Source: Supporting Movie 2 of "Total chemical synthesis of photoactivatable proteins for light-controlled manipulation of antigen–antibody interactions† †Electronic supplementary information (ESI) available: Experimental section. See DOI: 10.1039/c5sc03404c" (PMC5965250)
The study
The authors synthesise hen egg lysozyme (HEL), a model antigen, with a light-removable chemical group masking a residue in the surface bound by the HyHEL-10 antibody. They test these caged proteins in binding assays and on living primary B cells from MD4 transgenic mice, whose B cell receptors are specific for HEL.

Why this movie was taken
It is the single-cell calcium imaging part of the work. MD4 B cells were pre-stained with the calcium probe Fluo-4 (green, brighter when calcium rises) and placed on glass coated with 10 µg/mL HEL-K96NPE, which carries an NPE caging group on lysine 96. Left panel ("caged"): no photoactivation. Right panel ("UV actived"): 30 s photoactivation with a 405 nm laser. The file opens with a card of panel labels. Imaging lasted about 8 min, 151 frames at 3.2 s intervals, played at 33 frames per second. No clock or scale bar is seen in the frames checked; the exact moment of the laser exposure relative to the first image is not stated.

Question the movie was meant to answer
How does calcium in single B cells behave over time on this antigen, with and without photoactivation?

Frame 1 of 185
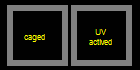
The system is a primary MD4 B cell meeting its antigen on glass. Nearly every B cell in these mice carries a receptor specific for hen egg lysozyme, so many cells should be able to answer the same stimulus. In B cells generally, surface antigen gathers receptors together, Lyn and Syk phosphorylate their signalling chains, and an adaptor complex with Btk activates PLCγ2. The IP3 it makes releases calcium from the endoplasmic reticulum, and store depletion then opens Orai channels that sustain entry from outside. Fluo-4 reports the resulting cytosolic calcium, but not the receptor steps before it.

Here lysine 96, part of the surface the HyHEL-10-type receptor grips, carries an NPE group that should hinder binding. Light at 405 nm should cleave it off and restore the native lysine. The test is whether cells stay near resting calcium on caged antigen and respond once it is uncaged, and whether they do so as single spikes, plateaus or oscillations. Because light is the difference between the panels, a direct effect of the laser on cells or dye must be kept in mind.

No cells are shown yet: this is the label card naming the caged and photoactivated conditions, so the cells' starting calcium is still unknown.

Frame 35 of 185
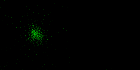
The caged-antigen B cell starts with modest cytosolic calcium. It shows as a single small, grainy Fluo-4 signal, probably the resting level of a living, dye-loaded lymphocyte, in which pumps in the plasma membrane and ER hold free calcium near 100 nM. Weak receptor engagement through residual affinity for the caged HEL, or contact with the glass, could also add a little, and one image cannot separate these.

No cell can be made out in the photoactivated panel. A B cell there may be so low in calcium or dye that it falls below detection, or it may not yet have settled into focus. Fluo-4 is not ratiometric, so the difference between panels is not a reliable difference in calcium; each cell must be judged against its own start.

With 151 images in 185 frames, this is probably the first time point. It gives a baseline rather than a response, and the laser's timing relative to it remains unknown.

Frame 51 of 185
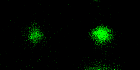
The B cell in the photoactivated panel now fires a strong calcium rise. Over about 50 s of recording it goes from undetectable to faint, then jumps to very bright Fluo-4 within the last 10 s or so, filling the cell body. A slow start followed by a steep upstroke suggests that receptor signalling built up IP3 until ER channels opened regeneratively, calcium promoting further release, probably with Orai entry joining in. The delay would cover receptor gathering and kinase steps on uncaged HEL.

Cells at the panel's edges appeared earlier, and the lower one brightened gradually. Settling into focus could explain some of these first appearances, but the central cell's late jump, unmatched by its neighbours, favours its own calcium release. Staggered onsets also argue against a simple instant laser effect, without excluding one.

The caged-antigen cell is not silent at first. Its Fluo-4 rises about 2.5-fold within 10 s, dips, peaks again near 42 s, and is now falling but still above its start. This could be a modest calcium transient from residual receptor engagement or touching the glass, or the cell moving through focus. It develops no upstroke like that of the other cell.

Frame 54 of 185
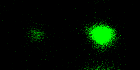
The B cell on uncaged HEL drives its calcium higher still. Its Fluo-4 signal holds, or dips slightly, for about 3 s and then climbs over the next two images until most of the cell body reads at maximum. The earlier jump was therefore not the peak, and the rise comes in steps. One reading is that a first IP3-driven release partly emptied the ER, and renewed release plus Orai entry then added to it faster than the calcium pumps could clear it. Fluo-4 alone cannot separate these sources, and display saturation hides the true peak.

The signal also looks wider, but in B cells spreading on antigen usually takes minutes, so this is probably dim cell margins becoming visible.

The neighbour at the lower edge shows no matching surge, so the response still looks cell-autonomous. The caged-antigen cell halves its signal over the same 10 s, most of it in the last image, to just below where it started. Its early rise thus ends within about a minute without renewing itself. Pumps clearing a small calcium load would fit, but so steep a step could also be a slip out of focus.

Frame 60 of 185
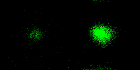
The B cell on uncaged HEL passes its calcium peak and begins to clear calcium, though it stays far above its dim start. Over about 19 s, Fluo-4 drops within two images, rebounds partly for one or two, then falls again until only the core still reads near maximum. Plasma-membrane and ER pumps are now probably outpacing a waning IP3-driven release, as stores empty and high calcium inhibits the IP3 receptors. The rebound could be a small further release, but a single reversal does not establish oscillation. The raised level that remains would fit Orai entry, although a fall still in progress would look the same this early. Bleaching alone would not produce the rebound.

The bright area shrinks as the signal falls, supporting the earlier view that its widening came from dim margins rather than spreading. The lower neighbour stays faint, and the caged-antigen cell only flickers near its low level, still without a triggered response.

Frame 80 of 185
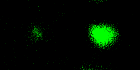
The B cell on uncaged HEL fires a second large calcium surge, so its response is repeating rather than simply decaying. Over about 50 s Fluo-4 falls to a trough still above the dim start, interrupted by a clear partial rebound about 35 s after the first peak, then jumps within 10 s until much of the cell body again reads at maximum. Receptor signalling is therefore probably still supplying IP3. The rebound may be a smaller release that failed to spread through the ER. Orai entry could meanwhile have held calcium up while ER pumps refilled the stores and IP3 receptors recovered from calcium inhibition, until release became regenerative again. A burst of Orai entry, or newly engaged receptors, could give the same upstroke.

Two big surges roughly 80 s apart suggest oscillation but do not establish a period. They also argue against bleaching as the main cause of the earlier fall, and are hard to explain as an immediate effect of one 30 s laser exposure. The lower neighbour fades almost from view before a slight return at the end, and the caged-antigen cell stays low and merely flickers, so neither surges.

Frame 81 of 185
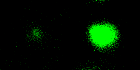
The B cell on uncaged HEL is still raising its calcium, so the second surge had not peaked one image ago. Within about 3 s the Fluo-4 signal at display maximum extends from the core to nearly the whole cell body, including margins that were still patchy. Release from the ER, Orai entry or both must therefore still be outrunning the calcium pumps. If ER release is the main source, the stores had probably recovered substantially since the first surge.

The margins probably brighten because calcium rises throughout the cell and lifts its thin, dim edges above display threshold; 3 s is short for real spreading. A calcium wave would usually cross a lymphocyte too quickly to follow at this interval, so the uneven filling does not locate the source. Saturation also prevents a firm comparison with the first peak.

The neighbours and the caged-antigen cell change no more than their usual flicker, so this rise remains confined to one cell.

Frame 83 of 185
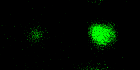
The B cell on uncaged HEL has turned from filling its cytosol with calcium to clearing it. The second surge peaks around the previous image, and Fluo-4 then falls in each of the next two, over about 6 s, leaving a patchy core still far above the dim start. Release probably shuts off quickly as high calcium inhibits the IP3 receptors and the stores run down, letting ER and plasma-membrane pumps dominate. Such a brief maximum favours a pulse of ER release over a large, steady Orai influx, though display saturation may have hidden an earlier start to the fall.

The first surge also began to drop within two images, so the cell repeats a similar sharp spike. Whether a partial rebound follows again is not yet known. The side that dims most may simply be thinner, so it does not locate a pump or channel.

The neighbours and caged-antigen cell only flicker.

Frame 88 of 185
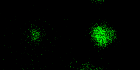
The B cell on uncaged HEL keeps clearing calcium from its second surge, now more slowly. Over about 16 s, Fluo-4 drops most in the first image, then declines in smaller steps, leaving a mottled cell body with little of its core still at maximum, yet far brighter than at the start. Slowing is expected as calcium falls, because the ER and plasma-membrane pumps work less hard at lower calcium; continued Orai entry through store-depleted signalling probably also holds the level up. Fluo-4 cannot separate these, and saturation near the peak distorts the decay's early shape.

The quick reversal that came about 10 s after the first peak is missing here, so it was probably not a fixed part of each spike. The larger rebound came about 35 s after that peak, and this fall is only about 22 s old.

The cell keeps nearly the same outline as it dims, so nothing spreads or contracts within this interval. It does look somewhat wider than at similar brightness after the first surge, which may be the start of slow spreading on the antigen.

The neighbours stay faint, and the caged-antigen cell remains near its starting level.

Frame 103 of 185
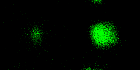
The B cell on uncaged HEL raises its calcium again, to a level below a full surge, and holds it there. Fluo-4 falls for about 10 s more to a trough still well above the dim start, turns upward, and climbs steeply by about 22 s. Over the next 25 s or so it stays high, with one shallow dip and recovery, while the margins remain patchy.

This rise starts roughly 35–40 s after the second peak, much as the partial rebound followed the first, so a smaller release part-way between surges may be recurring. This time the level holds. IP3 supply has probably continued: partly refilled stores could give a limited release, with sustained Orai entry keeping calcium up, though frequent small releases could also look like this plateau. The recovery argues against bleaching or dye loss as the main cause of the preceding fall.

The cell is also growing wider. At similar brightness its outline is now about a third broader than after the first surge, which fits slow spreading on the antigen; dim margins alone would not explain it, though focus could contribute.

The edge neighbours brighten only within their flicker, and the caged-antigen cell stays near its starting level.

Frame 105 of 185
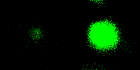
The B cell on uncaged HEL breaks out of its plateau into a third full calcium surge. Over about 6 s, Fluo-4 first spreads from the core at near-maximum signal, then saturates almost the whole cell body in one more image. This acceleration fits regenerative release through IP3 receptors: calcium held up during the plateau, probably partly by Orai entry, may have sensitised them while ER stores refilled. A sudden increase in entry could look the same. In a T-cell line, Orai-type entry itself oscillates and is the larger contributor to such pulses (PMC10641176), so release need not be the only pacemaker here.

This surge comes roughly 77 s after the second peak, close to the first interval of about 85 s. The plateau therefore looks like a smaller step before a large surge, and slow oscillation gains support, though saturation hides whether this is the peak.

The faint specks beyond one margin are too sparse to identify. The lower neighbour dims rather than joining in, and the caged-antigen cell stays near its starting level.

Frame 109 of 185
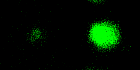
The B cell on uncaged HEL reaches the top of its third calcium surge and then begins clearing it. Fluo-4 stays near maximum across almost the whole cell body for about 6 s, then falls over the next two images, first at the margins and then as mottling within one side of the core. ER and plasma-membrane pumps have probably regained the advantage as IP3-driven release closes down. The second surge dropped sooner after filling the cell, so this one may have been larger or longer, perhaps helped by Orai entry carried over from the preceding plateau. Display saturation hides which.

The peak comes about 83 s after the second, very close to the first interval of about 86 s. This strengthens the case for slow oscillation, although two intervals are few. Thinner cytoplasm could explain why one side dims first.

The edge neighbours and the caged-antigen cell only flicker, so the pulse remains confined to one cell.

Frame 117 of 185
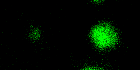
The lower neighbour on uncaged HEL now probably joins in with a calcium rise of its own. Its Fluo-4 signal is faint at first, climbs steeply over about 10 s, and stays up for most of the remaining time, somewhat above the level it showed early on, before it faded. Only its margin is in view, so movement into the field could contribute, but the margin does not shift sideways as it brightens, and the abrupt, held rise favours calcium. My view of a response confined to one cell therefore needs softening. The rise overlaps a small rebound in the central cell rather than its main surge; the cells may cross threshold separately, and a shared change of focus is not excluded.

The central cell keeps clearing its third surge. Fluo-4 drops for roughly 10 s, partly rebounds over the next two images, about 20 s after the peak, then falls again to a mottled level still far above its start. Small releases may sometimes interrupt pump-driven recovery while Orai entry holds the level up.

The upper neighbour and the caged-antigen cell do not visibly change, so the caged-antigen cell still shows no surge.

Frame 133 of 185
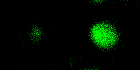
The B cell on uncaged HEL finishes clearing its third surge, then slowly rebuilds calcium without yet firing a fourth full one. Fluo-4 falls for about 25–30 s to a mottled trough, still far above the dim start, and climbs gradually over the last 20 s or so until part of the core again nears maximum. ER and plasma-membrane pumps probably dominate first; Orai entry and small IP3-driven releases may then lift calcium while the stores refill. About 83 s have passed since the third peak, which only now equals the earlier intervals, so the next surge is due rather than missed.

This trough is brighter than the two before it, and the cell is also broader at similar brightness than it was after the first surge. Sustained entry could raise the floor, while spreading on the antigen would widen the outline and engage more receptors; Fluo-4 does not report the receptors.

The lower neighbour loses its signal within about 10 s and stays faint, with only a slight return at the end. Its rise was therefore brief, perhaps a single calcium pulse, though with only its margin in view, movement out of the field remains possible.

The caged-antigen cell only flickers near its starting level, and its outline does not broaden.

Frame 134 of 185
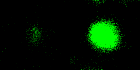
The B cell on uncaged HEL fires its fourth large calcium surge, with the slow rebuild giving way to a steep upstroke. Within a single 3 s image, Fluo-4 goes from mottled to display maximum across most of the cell body. This favours regenerative ER release: calcium rising slowly over the previous 20 s, probably through Orai entry and small releases, may have sensitised IP3 receptors while the stores refilled, until calcium-induced release took over. A sudden burst of entry remains possible.

This surge comes roughly 86 s after the third peak, in step with the two earlier intervals, so slow oscillation gains support. Continued pulsing implies that receptors are probably still sustaining IP3 production. Saturation prevents comparing peak heights.

The edge neighbours and the caged-antigen cell only flicker, so the surge is not a field-wide brightening.

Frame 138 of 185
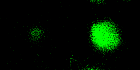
The B cell on uncaged HEL tops out its fourth calcium surge and is already clearing it. Fluo-4 spreads at maximum over clearly more of the cell body in one further image, the widest so far, then falls in even steps over the next three, about 10 s, until the core breaks into mottling still far above the dim start. IP3-driven release has probably closed down again through calcium inhibition and store depletion, leaving the ER and plasma-membrane pumps ahead, as after the earlier surges.

The peak falls about 90 s after the third, following intervals of about 86 and 83 s. That is a fairly regular rhythm, which would fit a cycle of store refilling and IP3-receptor recovery, or of delayed Orai entry. The great width of this surge probably combines high calcium with an outline that had already broadened. The same side dims first as after the third surge, which suggests a stable feature, such as thinner cytoplasm or cell tilt, rather than a travelling calcium wave.

The lower neighbour brightens modestly within about 3 s of this peak, and a sliver of another edge cell shows briefly. Neither is enough in view to call a response. The caged-antigen cell stays near its starting level.

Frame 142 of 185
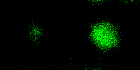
The B cell on uncaged HEL keeps clearing its fourth surge without interruption. Fluo-4 falls in every image over about 13 s, until the once-solid core is mottled throughout, yet still far brighter than at the start. ER and plasma-membrane pumps probably stay ahead of a release that has largely shut off. Calcium returned to the ER can be used again, but calcium pumped out of the cell must be replaced, so repeated surges probably depend on Orai entry, which could also keep this trough raised.

No rebound has appeared about 22 s after the peak. Smaller rises followed each of the first three surges, but at differing delays of roughly 20 to 40 s, so one may still come.

The two sides of the cell become more alike as the signal falls; display saturation may therefore have exaggerated the difference I attributed to thickness or tilt.

The lower neighbour's modest brightening fades within several seconds, so it was brief, and the caged-antigen cell stays near its starting level.

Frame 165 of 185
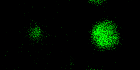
The B cell on uncaged HEL gives one more partial calcium rise and then settles onto a raised plateau instead of firing a fifth large surge on schedule. Over the first 20 s Fluo-4 dips, then climbs by about 40% for two images, roughly 40 s after the fourth peak. It falls back over the next 20 s, recovers partly, and stays mottled and far above the dim start. Partial rises came at a similar delay after the first and second surges, so they may be limited releases from partly refilled stores. On the plateau, Orai entry and perhaps small ER releases are probably nearly balancing the ER and plasma-membrane pumps.

Roughly 95 s have passed since the fourth peak, just beyond the longest earlier interval, and no steady climb like the one before that surge is clear. IP3 supply may be falling below the level needed for regenerative release, perhaps as receptors are internalised or inhibitory signalling builds. Slow store refilling could merely be delaying the next surge. Bleaching could hide a small rise.

The cell's outline at similar brightness is no longer widening much. The edge neighbours only flicker or fade. The caged-antigen cell stays near its starting level, without a surge.

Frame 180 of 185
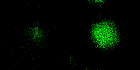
The B cell on uncaged HEL still holds raised calcium without a fifth large surge, so its slow rhythm has probably stopped or lengthened markedly. About 145 s have now passed since the fourth peak, well beyond the earlier spacings of about 83–90 s, which weakens my suggestion of a slightly delayed surge. Over this 48 s, Fluo-4 stays mottled. The core fills in a little about 30–40 s in, then dims by the end to slightly below where it began. If real, that hump may be a small ER release that failed to become regenerative.

IP3 supply has probably dropped below what full surges need, while residual Orai entry keeps calcium far above the dim start. Receptor internalisation or inhibitory signalling could cause this, but Fluo-4 reports neither; bleaching could contribute to the final dimming.

The edge neighbours only flicker, and the caged-antigen cell remains near its starting level, consistent with continued masking of lysine 96.

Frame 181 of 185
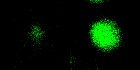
The B cell on uncaged HEL fires a fifth large calcium surge after its long pause. Within a single 3 s image, Fluo-4 jumps from mottled to near display maximum across most of the core, while the margins stay patchy, so the surge may still be rising. I was wrong that the rhythm had probably stopped: it had lengthened, to roughly 145–150 s since the fourth peak.

The receptors are therefore probably still sustaining some IP3, though perhaps less, so that refilled stores took longer to reach the threshold for regenerative release. Unlike the fourth surge, this one follows slight dimming rather than a steady climb, so a slow calcium rise is not a required trigger. A sudden burst of Orai entry remains possible. The size of the jump also shows that dye loss has not abolished reporting.

The edge neighbours and the caged-antigen cell change only within their flicker, so this is not a field-wide brightening.

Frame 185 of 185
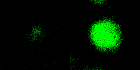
The B cell on uncaged HEL completes the rise of its fifth calcium surge and starts to clear it as the recording ends. Fluo-4 climbs for about 6 s more, saturating most of the cell body, then drops in one image and stays there in the last, with the core still largely at maximum. ER and plasma-membrane pumps have probably overtaken IP3-driven release again, but two images cannot distinguish a pause in the fall from a new plateau.

This peak comes roughly 155 s after the fourth, yet its near-full extent suggests that a longer wait did not mean a weak release, though saturation limits that comparison.

Over the movie, this cell answers with repeated, slow surges on a raised baseline while its outline slowly broadens. The caged-antigen cell shows only a modest rise in the first minute, then flickers low, and its outline does not broaden. That fits lysine 96 masking limiting, though perhaps not abolishing, receptor engagement. With one fully visible cell per condition, cell variability, focus and direct laser effects are not excluded.

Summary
MD4 B cells carry receptors for HEL. In B cells generally, receptor engagement activates PLCγ2; the IP3 it makes releases ER calcium, and store depletion opens Orai channels. Fluo-4 reports only the resulting calcium.

Taking frame 35 as time zero (an assumption), the caged-antigen cell rises about 2.5-fold within 10 s, dips and peaks again near 42 s, falls back by about 60 s, and then flickers slightly below its start until 480 s. The central cell on uncaged HEL is undetectable at first, faint later, then rises steeply by about 50 s. Its calcium peaks near 61, 147, 230, 320 and 474 s. Three intervals last about 86, 83 and 90 s; the fourth lasts about 154 s, with raised calcium throughout and no full surge. The fifth surge is beginning to clear at the end. Over minutes its outline at similar brightness becomes about 45% wider.

Each surge may reflect regenerative ER release, ended by calcium inhibition, store depletion and pumping, with Orai entry refilling stores and supporting the raised troughs. Oscillating Orai-type entry is an alternative: in a T-cell line it is the larger contributor (PMC10641176). Fluo-4 cannot separate these sources, and saturation hides true peak heights.

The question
The movie answers partly. With photoactivation, the central B cell makes five slow calcium surges on a raised baseline, four of them fairly regular (peaks in frames 54, 81, 107, 135 and 183; falls in frames 60, 88, 117, 142 and 185). Without it, the caged-antigen cell shows one modest two-humped rise (frames 37–53) and then only flickers (frames 54–185). This fits uncaging of lysine 96 allowing sustained receptor engagement. The early rise may be residual binding, contact with the glass or a focus change. Each condition has one fully visible cell, the laser's timing is unknown, and no light-only control is shown, so cell variability and direct laser effects remain possible. Partly visible neighbours in the photoactivated panel mostly do not surge, so the typical response is not established.

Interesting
Calcium pulses repeat, but the last interval nearly doubles. IP3 supply or store refilling may have slowed without stopping. The long gap is clear; the cause is a guess. Many more cells, a ratiometric calcium dye with an ER calcium sensor, and Orai or PLCγ2 inhibitors could test it.

Smaller rises come about 35–40 s after the first, second and fourth peaks (frames 66, 95 and 147), and sooner after the third (frame 113). They may be limited releases from half-refilled stores. I am moderately sure of the pattern, less so of the meaning. Faster, unsaturated imaging with an ER calcium sensor could test it.

The responding cell broadens while it pulses, and the caged-antigen cell does not. In the companion receptor movie, MD4 receptor footprints stay tiny on this caged antigen and enlarge over minutes after the laser exposure, so spreading on uncaged HEL is likely, and in other work spreading amplifies receptor signalling (PMC10715734). Focus could contribute. A membrane label imaged with calcium could test whether spreading helps sustain the surges.

The lower neighbour brightens briefly near 245–260 s, overlapping a small rebound of the central cell. Cells may differ in the antigen they engage or in threshold. Confidence is low, because only its margin is visible and movement or focus could mimic a pulse. Wider fields with receptor and antigen labels, plus a 405 nm exposure on uncageable control antigen, could test it.

